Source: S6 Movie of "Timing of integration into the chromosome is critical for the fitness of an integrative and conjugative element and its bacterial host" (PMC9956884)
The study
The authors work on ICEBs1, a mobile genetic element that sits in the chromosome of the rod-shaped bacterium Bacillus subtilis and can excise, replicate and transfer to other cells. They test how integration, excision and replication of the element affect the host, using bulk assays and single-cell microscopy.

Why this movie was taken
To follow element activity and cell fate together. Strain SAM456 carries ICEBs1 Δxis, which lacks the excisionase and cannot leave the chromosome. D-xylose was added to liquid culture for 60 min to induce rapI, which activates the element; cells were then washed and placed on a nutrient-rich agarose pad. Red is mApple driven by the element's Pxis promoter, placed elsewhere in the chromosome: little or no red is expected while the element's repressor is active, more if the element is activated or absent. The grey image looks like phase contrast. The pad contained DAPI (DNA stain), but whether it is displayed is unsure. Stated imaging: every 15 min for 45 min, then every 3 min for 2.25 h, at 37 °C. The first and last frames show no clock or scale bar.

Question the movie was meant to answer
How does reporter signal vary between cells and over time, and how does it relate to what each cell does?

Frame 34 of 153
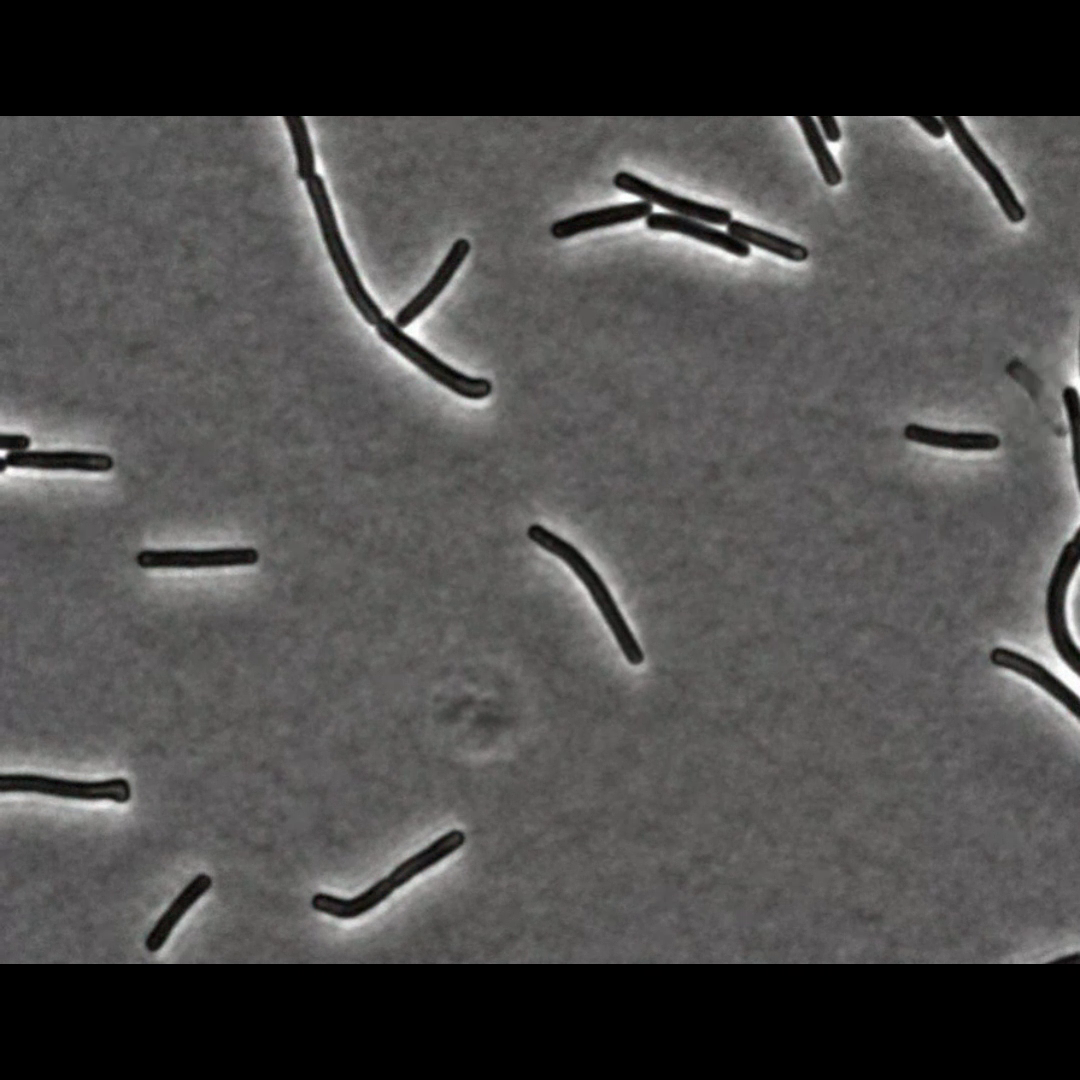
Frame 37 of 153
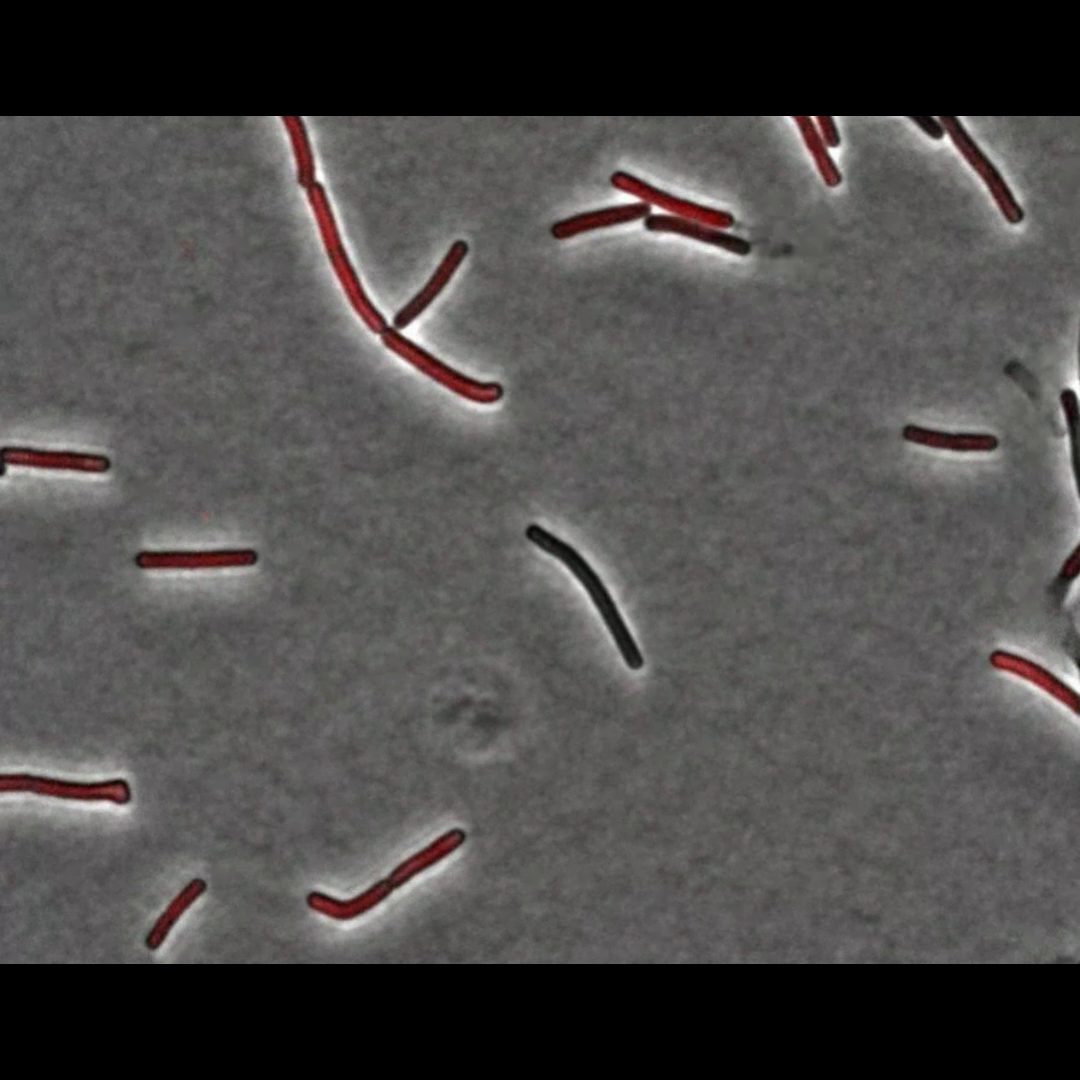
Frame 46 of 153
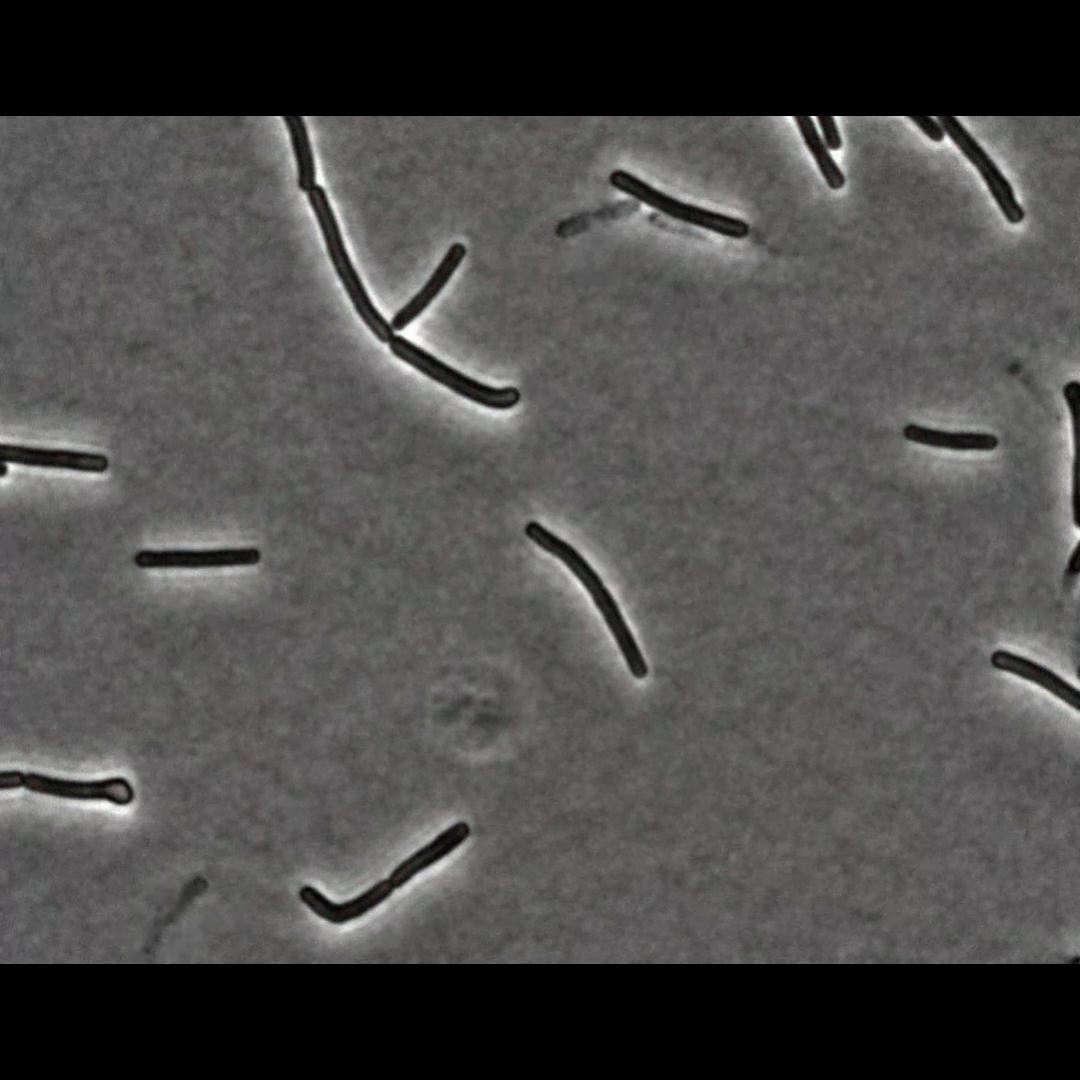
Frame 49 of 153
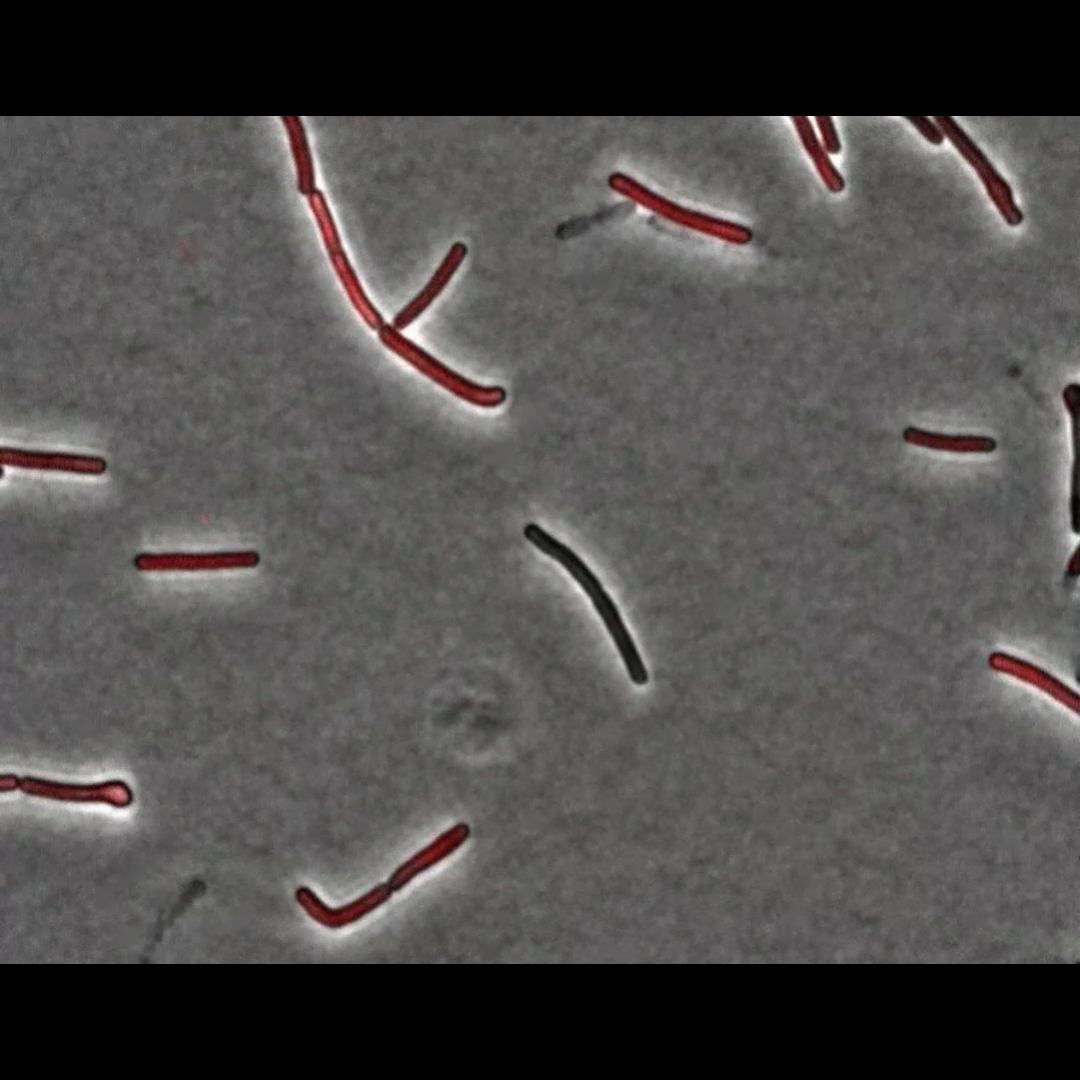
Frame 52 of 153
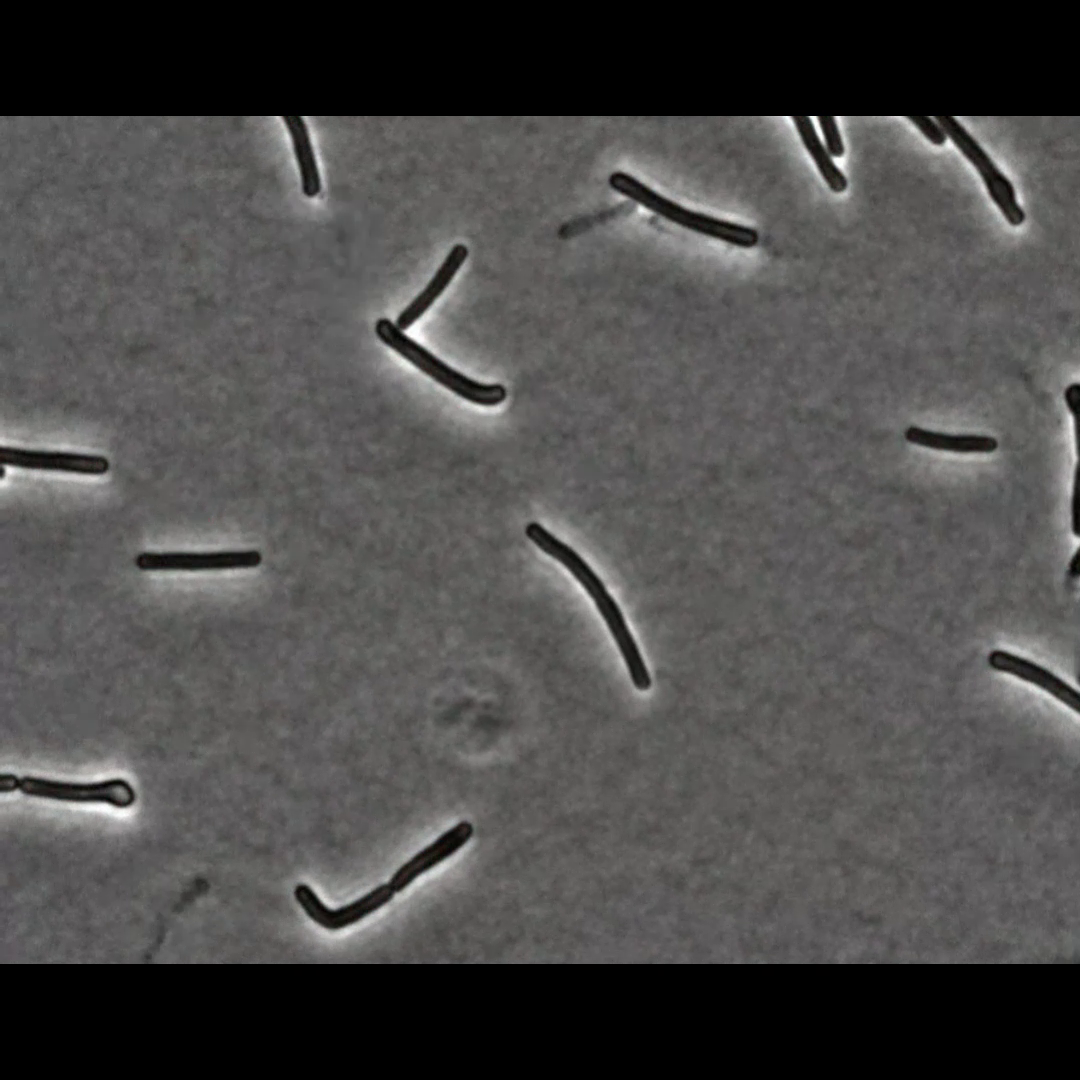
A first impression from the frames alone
Cells shrink by about a tenth and hold for minutes before bursting. Frames: the lower-left rod shortens and thins by frame 37 and is a ghost by frame 46. The left cluster rod shortens and brightens in mApple before frame 46. The chain segment shortens, pulls its tip back and looks paler at frame 49, then is gone at frame 52. mApple is still inside during the shrunken state. Inference: turgor drops while the membrane still retains a protein the size of mApple, so small-solute leakage or depolarisation may precede rupture. Rupture from simple over-pressure would not predict a prior recoil. The image interval leaves the lead time uncertain, at about 3-9 min.

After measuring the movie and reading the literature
Some dying bacteria shrink before they burst
Of ten dying bacteria that could be measured, three contracted abruptly and three slowly before bursting with their red protein still inside, while four did not clearly shrink; the source paper already reports shrinkage before bursting.

In this movie most bacteria carry an activated mobile element that cannot leave the chromosome, and they die by lysis. The reader proposed that cells shrink and wait for minutes before bursting. The contraction is real in all three cells named, but it is not general, and the wait is seen in two of the three.

Untested first: nothing in this movie reports membrane voltage or small-molecule leakage, and shape is sampled only every 3 min and mApple about every 6 min. The cause is therefore inferred.

Seen: the left cluster rod loses 22% of its area, 10% of its length and 13% of its width between two time points, stays small for one more, and is then a ghost; its mApple is 1.46 times brighter. The lower-left rod loses about 12% of its area and stays small for three time points with mApple inside, though it touches the field edge. The chain tip had been advancing and is pulled back 15 px against about 1 px of drift; the contracting segment is already paler, brighter in mApple, and gone at the next time point. The non-red survivor grows steadily meanwhile.

Against a general rule: among ten lysing cells that could be measured, three contracted abruptly, three shrank slowly and four did not clearly shrink. In S2, one isolated cell shrank 16% in the frame before lysis and three other objects did not. In the non-lethal S3 control, 7 of 320 steps showed a drop above 5%; six lie in one crowded group of intact growing cells, so the measure has some false positives. The four cells without shrinkage dimmed before lysis, but dimming as large also occurred in cells that did not lyse soon.

The best explanation for the three abrupt cells is loss of turgor through a membrane that leaks ions and small molecules but holds protein, followed by wall breakdown. In one cell the brightening fits concentration by volume loss (about 1.47 expected), but background subtraction makes that weak evidence.

The source paper already reports the main point: ~25% loss of surface area at propidium iodide uptake in 20 cells, lysis on average within 12 min, and suspected loss of proton motive force activating autolysins, illustrated in S3 Fig. Figs 4, S4, S5 and S6 add nothing on shrinkage. Only mApple retention in three shrunken cells is left as new. GFP loss in phase-dark E. coli is known. The score is low.

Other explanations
1. Segmentation, focus or drift artefact: about 4% for the 3 named cells. The control movie shows the measure can err in crowded fields (7 of 320), but these cells also contract in the crops, drift is <=1.1 px, and the chain tip recoils 15 px.
2. Brightening due to display or rolling-ball subtraction (Methods) or changed phase darkness: about 35% as a contributor. Left rod and chain tip cell stay steady while the cluster rod brightens (69 -> 72, 43 -> 42), but they did not shrink then. It cannot explain the contraction.
3. Red from another dye: about 5%. The caption lists only DAPI and ghosts are not red.
4. Protein-sized leakage before contraction: about 5% for the named cells (mApple kept 3 of 3). Possible for the 4 dimming cells, but similar dimming occurs without lysis, so not shown.
5. Wall rupture at full turgor: unlikely for the named cells, not excluded for the 4 of 10 (and 3 of 4 in S2) without prior shrinkage; contraction lasting <3 min would be missed.
6. Growth arrest with slow shrinkage: better than sudden turgor loss for the 3 gradual cells.

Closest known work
Nearest: PMC9956884 (source, opened): same element and lethal condition, same contraction before lysis, with PI in 20 cells. Different strain (SAM427, no mApple), so it does not say whether a protein stays inside. What is left as new: mApple kept in 3 of 3 abrupt shrinkers, and 4 of 10 cells without clear shrinkage.
PMC3869158 (opened, passages): E. coli lacking mechanosensitive channels under hypo-osmotic shock; some cells lose GFP yet stay phase dark, others burst. Shows varied fates and that protein loss is separable from loss of phase density; other organism and trigger.
PMC8372035 (opened, passages): beta-lactam lysis in E. coli, model of turgor loss by solute outflow; sorbitol shock shrinks length ~7%. Supports turgor-dependent length only.
PMC5589764 (opened for search terms; nothing on prior shrinkage in the matches): endolysin death in B. subtilis.
PMC4729933 (abstract only): prodigiosin, membrane leakage and autolysins in B. subtilis.

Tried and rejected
Skeleton lengths and widths were unstable in dim or touching cells; area, ellipse axes, tip position and crops were used instead. A row-run width for the chain failed at f50 (pale core) and was replaced. Automatic measurement of three touching cells failed. 'All lysing cells shrink first' was rejected by 4 of 10 cells here and 3 of 4 in S2. 'About a tenth' fits length; area loss in the best-measured cell is 22%. A clean two-class split by mApple (6 brighter, 4 dimmer) was not kept as a finding: cells were chosen after looking, red is sampled every ~6 min, and red falls as large occur without lysis.

